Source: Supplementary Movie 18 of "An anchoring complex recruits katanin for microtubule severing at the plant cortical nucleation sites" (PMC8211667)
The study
The authors film fluorescently tagged proteins in living, non-dividing Arabidopsis thaliana epidermal cells, in normal and mutant plants, to test what the proteins Msd1 and Wdr8 do where new microtubules form on existing ones.

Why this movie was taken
It belongs to a set of three (Movies 16 to 18) on new microtubules that form parallel to an existing one, rather than as a branch. By the order of the text this one should show Wdr8-GFP (the others Msd1a-GFP and Msd1b-GFP), in a wild-type cotyledon pavement cell; its own description was not available, so the exact protein is not certain. Magenta: the GFP-tagged protein. Green: microtubules (mCherry-TUB6). One panel, confocal. The printed clock runs from -40 s to 80 s, about 2 s per frame; zero was set by the authors. Scale bar probably 2 µm, as in the sister movies. Arrowheads and triangles are drawn by the authors.

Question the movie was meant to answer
Is the tagged protein found at a site of parallel microtubule formation, and if so, when?

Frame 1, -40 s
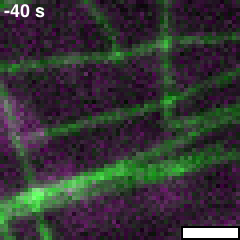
The cortical array of this non-dividing epidermal cell is a sheet of microtubules held just beneath the plasma membrane, where it guides cellulose deposition and so cell shape. Plant cells lack centrosomes. From other work, γ-tubulin ring complexes, many brought by augmin, land on the sides of existing microtubules and start new ones, either as branches at roughly 40° or parallel to the mother; katanin can later free the daughter by cutting near its minus end. Msd1 and Wdr8 form a conserved complex linked to γ-tubulin and microtubule minus ends in other organisms. The experiment asks whether the tagged protein, probably Wdr8, sits where a parallel daughter starts, and whether it arrives before, with or after growth.

At 40 s before the authors' zero, the array is already built. The mCherry-tubulin shows a strong bundle, probably several microtubules, that splays into fainter strands, with thinner, probably single, microtubules running roughly alongside and a few steeper ones crossing them. The brighter crossings probably reflect overlapping polymer, so they are not evidence of nucleation. The tagged protein is mostly diffuse, with a hazy patch around one steep microtubule and the nearby end of a thin one, perhaps a cytoplasmic pool. No discrete spot yet stands out convincingly on the lattice, and a new parallel microtubule cannot be identified.

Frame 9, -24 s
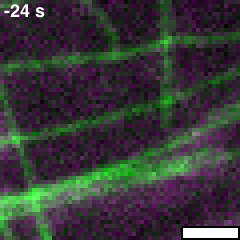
The array is remodelling while the tagged protein remains without a clear fixed site. Beside the main bundle, the faint strand near the lower end of a steep microtubule is intact until about -30 s, then shortens from that end outward: it is lost near the steep microtubule by -26 s while its farther part is still present at -24 s. An end that retreats along the strand, at roughly 0.2-0.3 µm/s, fits depolymerisation better than sideways merging, and is near the plus-end shrinkage reported in cotyledon epidermis, about 19 µm/min (PMC5443160). The steep microtubule itself reaches down to the bundle by -34 s and has begun to withdraw by -24 s. Elsewhere, the thin microtubule that faded near another steep one now meets it and extends beyond, advancing about 0.9 µm in 8 s. That is near 7 µm/min, so probably plus-end growth, although haze lay over its end earlier.

The tagged protein's patch there disperses within about 6-10 s, and similar haze drifts along the main bundle's flank. This mobility supports a cytoplasmic pool, perhaps carried by streaming. Brief coincidence with the upper strand at -26 to -24 s lies within that haze, so it does not establish recruitment. No parallel daughter is recognisable yet.

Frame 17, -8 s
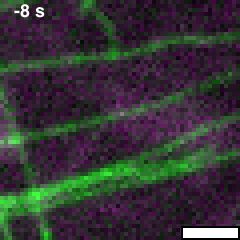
One steep microtubule carries through a switch to rapid shortening (catastrophe) while its neighbours stay put, the dynamic instability by which the array keeps renewing itself. Its lower end still lies just past the thin microtubule at -22 s, has withdrawn between the two upper microtubules by -18 s, and the polymer is gone by -10 s. The end retreats at roughly 0.4 µm/s if the bar is 2 µm, and both bright crossings vanish with it, supporting overlap rather than nucleation there. The faint strand beside the bundle, already shortening, also finishes disappearing by about -20 s, so two microtubules depolymerise side by side while the thin one between them persists.

The tagged protein's haze leaves the bundle's flank and, by -10 to -8 s, spreads between the bundle and the thin microtubule, consistent with a mobile cytoplasmic pool. At -8 s a tiny brighter point lies on the thin microtubule at the haze's edge. It might be a complex landing, but one frame cannot separate that from noise. No parallel daughter is recognisable.

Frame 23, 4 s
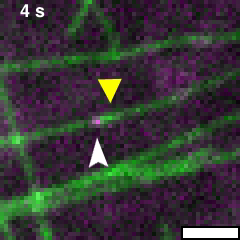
A parallel daughter microtubule appears to start on the thin microtubule, and the tagged protein (probably Wdr8) gets there first. A faint spot sits at the arrowheaded site by -4 s, stays put and sharpens through 2 s, unlike the drifting haze. Extra tubulin shows weakly beside it at 0 s, is clear on one side by 2 s and is about 0.5 µm long by 4 s, as expected if a daughter overlaps its mother. The triangle probably marks its growing end. The extension from 0 to 4 s is near 6 µm/min, within about one standard deviation of the mean plus-end growth reported in cotyledon epidermis, 7.4 µm/min (PMC5443160).

The protein thus precedes clearly visible polymer by about 4-6 s and stays at the daughter's origin, probably with γ-tubulin at the minus end, though γ-tubulin is not labelled here. The point seen at -8 s lay about 1 µm away and was gone by -4 s, so it was not a stable landing at this site.

The main bundle meanwhile loses a member: from about -2 s it thins from its thickest side, and the loss sweeps about 3 µm along it by 4 s. Near 0.5 µm/s, this suits plus-end catastrophe. Elsewhere, a steep strand beyond the upper microtubule extends about 1 µm, presumably plus-end growth.

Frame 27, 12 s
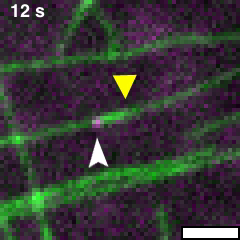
The new daughter microtubule elongates from one end while the tagged protein (probably Wdr8) remains at its origin, as expected if the protein marks an anchored minus end. The spot stays at the arrowheaded site from 4 to 12 s, flickering in strength, while the brighter tubulin stretch lengthens by about 0.4-0.5 µm. That is roughly 3-4 µm/min, on the slow side for a cotyledon plus end. The spot neither travels with the advancing tip nor scatters like the nearby haze, which argues against plus-end tracking. No matching stretch grows the other way, so the daughter has one active end, presumably with γ-tubulin capping the other. It grows away from the mother end that advanced earlier, so the two may be antiparallel, if that end belongs to the same mother.

Meanwhile, the loss that began inside the main bundle reaches the upper strand splaying from it. The strand still joins the bundle at 4 s, but by 12 s a gap of about 2 µm has opened from the bundle outward. The retreat keeps near 0.5 µm/s, so it is probably one microtubule depolymerising from its plus end. The steep strand noted earlier now reaches the upper microtubule, so growth and shrinkage continue side by side.

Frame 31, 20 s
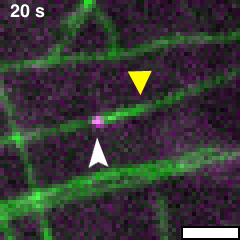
The daughter microtubule keeps growing along its mother while the tagged protein (probably Wdr8) holds, and probably builds up, at its origin. Between 12 and 20 s the brighter tubulin stretch gains about 0.6 µm, roughly 4-5 µm/min, so plus-end growth continues without an obvious pause. The spot dims at 14 s, then becomes stronger and slightly broader by 18-20 s, which could mean more protein bound or simply better focus. Tip and spot are now about 1.6 µm apart, strengthening the case for a minus-end position. Katanin has not visibly freed the daughter, since its start stays with the spot.

The nearby haze shifts from above the mother to the bundle's flank, so the pool remains mobile while the spot does not.

The remaining upper strand vanishes by 16 s, its near end having moved off at the same fast pace, near 0.5 µm/s. That completes an end-wise loss that ran from inside the bundle through the splayed strand, which fits depolymerisation of one microtubule better than its detachment from the cortex.

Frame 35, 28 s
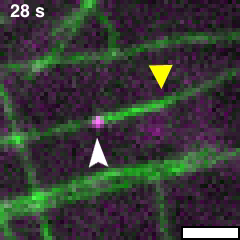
The daughter microtubule polymerises faster along its mother while the tagged protein (probably Wdr8) stays at its origin. The brighter tubulin stretch gains about 1 µm from 20 to 28 s, roughly 8 µm/min. That is nearly twice its pace over the previous 8 s but still ordinary for a cotyledon plus end (7.4 ± 1.4 µm/min in PMC5443160). The tip is now about 2.5-2.8 µm from a spot that stays put and remains strong in every frame, so its persistence no longer depends on one bright frame. The protein therefore outlasts the initiation step, probably as part of a minus-end complex. The mother's other side does not brighten, and no gap opens at the spot, so there is no sign of katanin release.

Haze gathers below the daughter from 24 s, but it lies off the lattice and probably belongs to the mobile pool.

Below the main bundle, a faint steep microtubule grows by its tip until it meets the bundle at about 26 s. Its end has advanced steadily toward the bundle for about 2 µm since roughly 0 s, near 5 µm/min, so it arrived from elsewhere and did not branch from the bundle.

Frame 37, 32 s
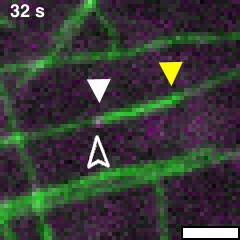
The tagged protein (probably Wdr8) abruptly leaves the daughter's origin while the daughter keeps growing. The spot is still strong at 30 s, but only a weak trace remains at 32 s, so after about 35 s at this site most of it is lost within one 2 s interval. Tubulin stays sharp at the same place and the nearby haze persists, which argues against a focus shift. So steep a drop also fits dissociation better than gradual bleaching, though later frames must show that it lasts. The authors' open arrowhead probably marks this loss.

From other work, the Msd1-Wdr8 complex first tethers the daughter's minus end and then recruits katanin, whose cutting releases the daughter (PMC10095862), so this may be the moment of release. No cut is visible, however: the daughter's start, probably marked by the new white triangle, still lies at the old spot. Retreat of that end would support release.

The leading end gains about 0.3-0.4 µm, roughly 5-6 µm/min, slower than just before but within its earlier range, so plus-end growth does not visibly depend on the protein staying at the origin.

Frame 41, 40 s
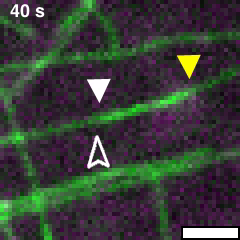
The tagged protein (probably Wdr8) stays away from the daughter's origin while the daughter keeps elongating. The weak trace at 32 s is gone by 34 s and does not return through 40 s, although the microtubules remain sharp. The loss is therefore lasting, which strengthens the case for dissociation.

The daughter's start has not visibly moved from the white triangle, about 8 s after most of the protein left. Loss of the protein is thus not followed at once by rapid minus-end shrinkage. The end may still be attached, or katanin may have cut it and left it stable or shrinking too slowly to resolve. Release remains unproven.

The leading end gains about 0.5-0.7 µm, roughly 4-5 µm/min. Haze surrounds this tip from 36 s, but it is broad and extends off the lattice, so it probably belongs to the mobile pool rather than tracking the plus end.

Elsewhere, the upper steep bundle's lower strand extends to meet a neighbouring steep microtubule, probably by tip growth.

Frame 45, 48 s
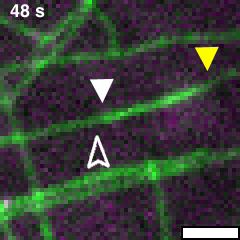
The daughter microtubule is still elongating, and its trailing end shows no clear shortening yet. The tagged protein (probably Wdr8) does not return to the origin. The authors' white triangle advances by about 0.1 µm, but the brighter tubulin stretch begins at almost the same place as at 40 s. Slow minus-end loss after katanin release is possible, but any shift is too small to show it, and no cut is seen.

At the leading end, the authors' marker advances about 0.7 µm, but the clearly brighter stretch gains only about 0.3-0.4 µm and tapers faintly beyond. Growth may have slowed, or the tip is hard to separate from the mother. The haze lags below the daughter, which supports a mobile pool over plus-end tracking.

Elsewhere, a second compact spot of the protein builds up on the main bundle from about 40 to 46 s and holds, probably another docked complex, though no daughter can be resolved there. A strand reaches the upper steep bundle by 46 s, probably by tip growth. Where the lower steep microtubule meets the main bundle, tubulin brightens across the bundle from about 44 s, probably because the microtubule is growing over it.

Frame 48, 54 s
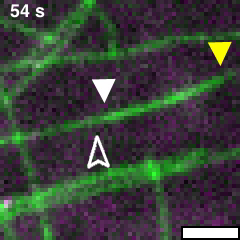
The daughter microtubule keeps polymerising at its leading end, with no sign of pause or catastrophe more than 20 s after the tagged protein (probably Wdr8) left its origin. The brighter tubulin stretch fills in past its 48 s taper and gains at least 0.5 µm in 6 s, about 5 µm/min or slightly more. The slowdown I suggested at 48 s was therefore probably just difficulty separating the tip from its mother.

The trailing end is less clear. The white triangle advances by less than one pixel and the bright stretch begins at nearly the same place, so slow minus-end loss, and hence release by katanin, remains unproven.

The tagged protein does not return to the origin, and its haze below the daughter thins and spreads by 54 s, as a mobile pool would. A compact spot on the main bundle stays put throughout, possibly another docked complex, although no daughter can be resolved there. Its persistence argues against general bleaching or defocus hiding protein at the origin.

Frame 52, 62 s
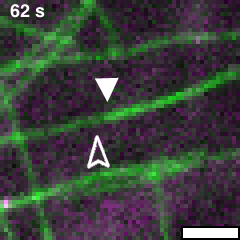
The daughter microtubule keeps polymerising until its leading end reaches the edge of the field, so plus-end growth can no longer be followed. The tubulin brightens past the earlier faint tip and reaches the edge by about 60-62 s, with the authors dropping their marker at 60 s. The trailing end lies about 0.2-0.3 µm past the abandoned origin. The white triangle advances by about 0.1 µm, while the bright stretch barely shifts. The accumulated offset since 32 s favours very slow minus-end loss, at most about 0.5 µm/min, and so makes release more plausible, although no cut is seen.

Within the main bundle, another member appears to depolymerise: the thick region is lost progressively from the compact spot's side from about 57 s, leaving a thinner line. A retreat near 0.5 µm/s suits plus-end catastrophe, and it runs in the same direction and at about the same speed as the bundle's loss soon after the authors' zero, so these members may share polarity.

The tagged protein (probably Wdr8) does not return to the daughter's origin. The bundle spot outlasts the strand's loss, so it is probably docked on a surviving microtubule. A faint point on the upper microtubule at about 62 s lies within haze and could be a landing or noise.

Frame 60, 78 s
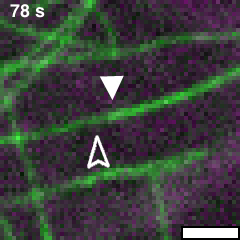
The daughter microtubule persists on its mother while its trailing end shifts further from the abandoned origin and then holds. The bright stretch now begins about 0.4-0.5 µm past the origin. Nearly all of the roughly 0.2 µm shift in this interval comes before about 70 s, at about 1.3 µm/min, close to the minus-end shrinkage reported in cotyledon epidermis (1.4 µm/min, PMC5443160), and none is seen after. From other work, free minus ends in this array mostly pause or slowly depolymerise (PMC10980340), so release, probably by katanin, is now likelier, though no cut was seen. The tagged protein (probably Wdr8) has not returned there.

The compact spot on the main bundle dims from about 66 s and is gone by 70 s. The bundle stays continuous there until about 72 s, then thins over more than 2 µm from that side by 78 s. Near 0.4-0.5 µm/s, this suits plus-end catastrophe better than slow minus-end loss, so the spot's departure need not have caused it. The strand already shrinking at 62 s keeps retreating, and the bundle narrows further along.

The faint point on the upper microtubule does not persist, so it was no stable landing.

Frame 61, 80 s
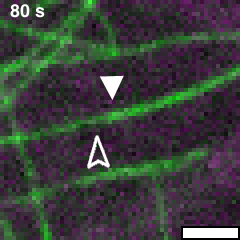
The daughter microtubule is unchanged over these last 2 s. Its bright stretch still begins about 0.4-0.5 µm past the abandoned origin and has not moved since about 70 s, so its trailing end has paused. The tagged protein (probably Wdr8) has not returned, about 48 s after most of it left, so the daughter does not need it at the origin to persist over this time. Release, probably by katanin, remains inferred.

In the main bundle, the bright region withdraws by perhaps 0.4-0.5 µm more from the lost spot's side, in keeping with the depolymerisation already under way, though one frame of change is close to noise.

For this single event, the protein arrives a few seconds before visible polymer, stays about 35 s while the daughter grows, then leaves abruptly. That fits a role in anchoring the minus end and preparing its release more than in starting it: from other work, the Msd1-Wdr8 complex joins nucleation sites just after γ-tubulin complexes, tethers the daughter and recruits katanin (PMC10095862). Localisation alone cannot show here that it is required.

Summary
Plant cells have no centrosome, so the cortical array renews itself by starting microtubules on the sides of existing ones, usually from γ-tubulin complexes, while others shrink. Here the array remodels throughout: a steep microtubule depolymerises by -10 s, and a member of the main bundle is lost end-wise from about -2 s, through its splayed strand, by 16 s. The tagged protein (probably Wdr8) is at first only a mobile haze. By -4 s it forms a stationary spot on a thin microtubule. By 2 s a short stretch of extra tubulin extends from one side of it, and this parallel daughter grows along its mother at about 5 µm/min on average, with a faster spell near 8 µm/min around 20-28 s, until it reaches the field edge near 60 s. The spot stays at the origin until 30 s, is mostly lost by 32 s, and does not return. The daughter's trailing end then shifts about 0.4-0.5 µm away, mainly between about 58 and 70 s, and pauses. This suits slow minus-end loss after release, probably by katanin, though no cut is seen. From about 57 s much of the main bundle depolymerises.

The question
Yes. The tagged protein is at the site of parallel microtubule formation, and it arrives first. The spot appears by -4 s, about 4-6 s before a daughter can be resolved, is clear beside the first short stretch at 2 s, and remains strong through 30 s while the other end grows away. Only a trace is left at 32 s, and none by 34 s. The two sister movies show the same order: a spot within a few seconds before the authors' zero, a growing daughter, then lasting loss of the spot, near 32 s in one and 56 s in the other. The movie answers where and when clearly for this one event. It does not fully fix the order, because a very short daughter would be hidden against its mother. Nor does it confirm the protein's identity, show γ-tubulin, or test whether the protein is needed.

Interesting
1. The daughter outlives the abrupt loss of the protein by 48 s, its trailing end receding only about 0.6 µm/min on average, in a brief spell and then a pause. A minus-end stabiliser may protect it; SPR2 does this in other work (PMC10980340). In one sister movie the trailing end recedes faster, by more than 1 µm over a similar time. Confidence: high for the loss, moderate for the drift. Test: image the protein with a γ-tubulin complex marker, katanin and SPR2, and repeat in katanin and SPR2 mutants.

2. A second compact spot builds up on the main bundle from about 40 s, holds until about 64 s and is gone by 70 s, with no daughter resolved. It could be an inactive complex, or a minus end hidden in the bundle. Confidence: moderate that it was docked, low on its meaning. Test: measure how often single-microtubule spots yield daughters, with γ-tubulin labelled.

3. The bundle loses polymer three times from the same side, from about -2, 57 and 72 s, each time near 0.5 µm/s, while the nearby daughter persists. Its members may share polarity and undergo catastrophe independently, or be coordinated by cross-linkers. Confidence: high for the thinning, moderate for shared polarity, low for coordination. Test: track EB1 and MAP65 in many bundles against chance timing.

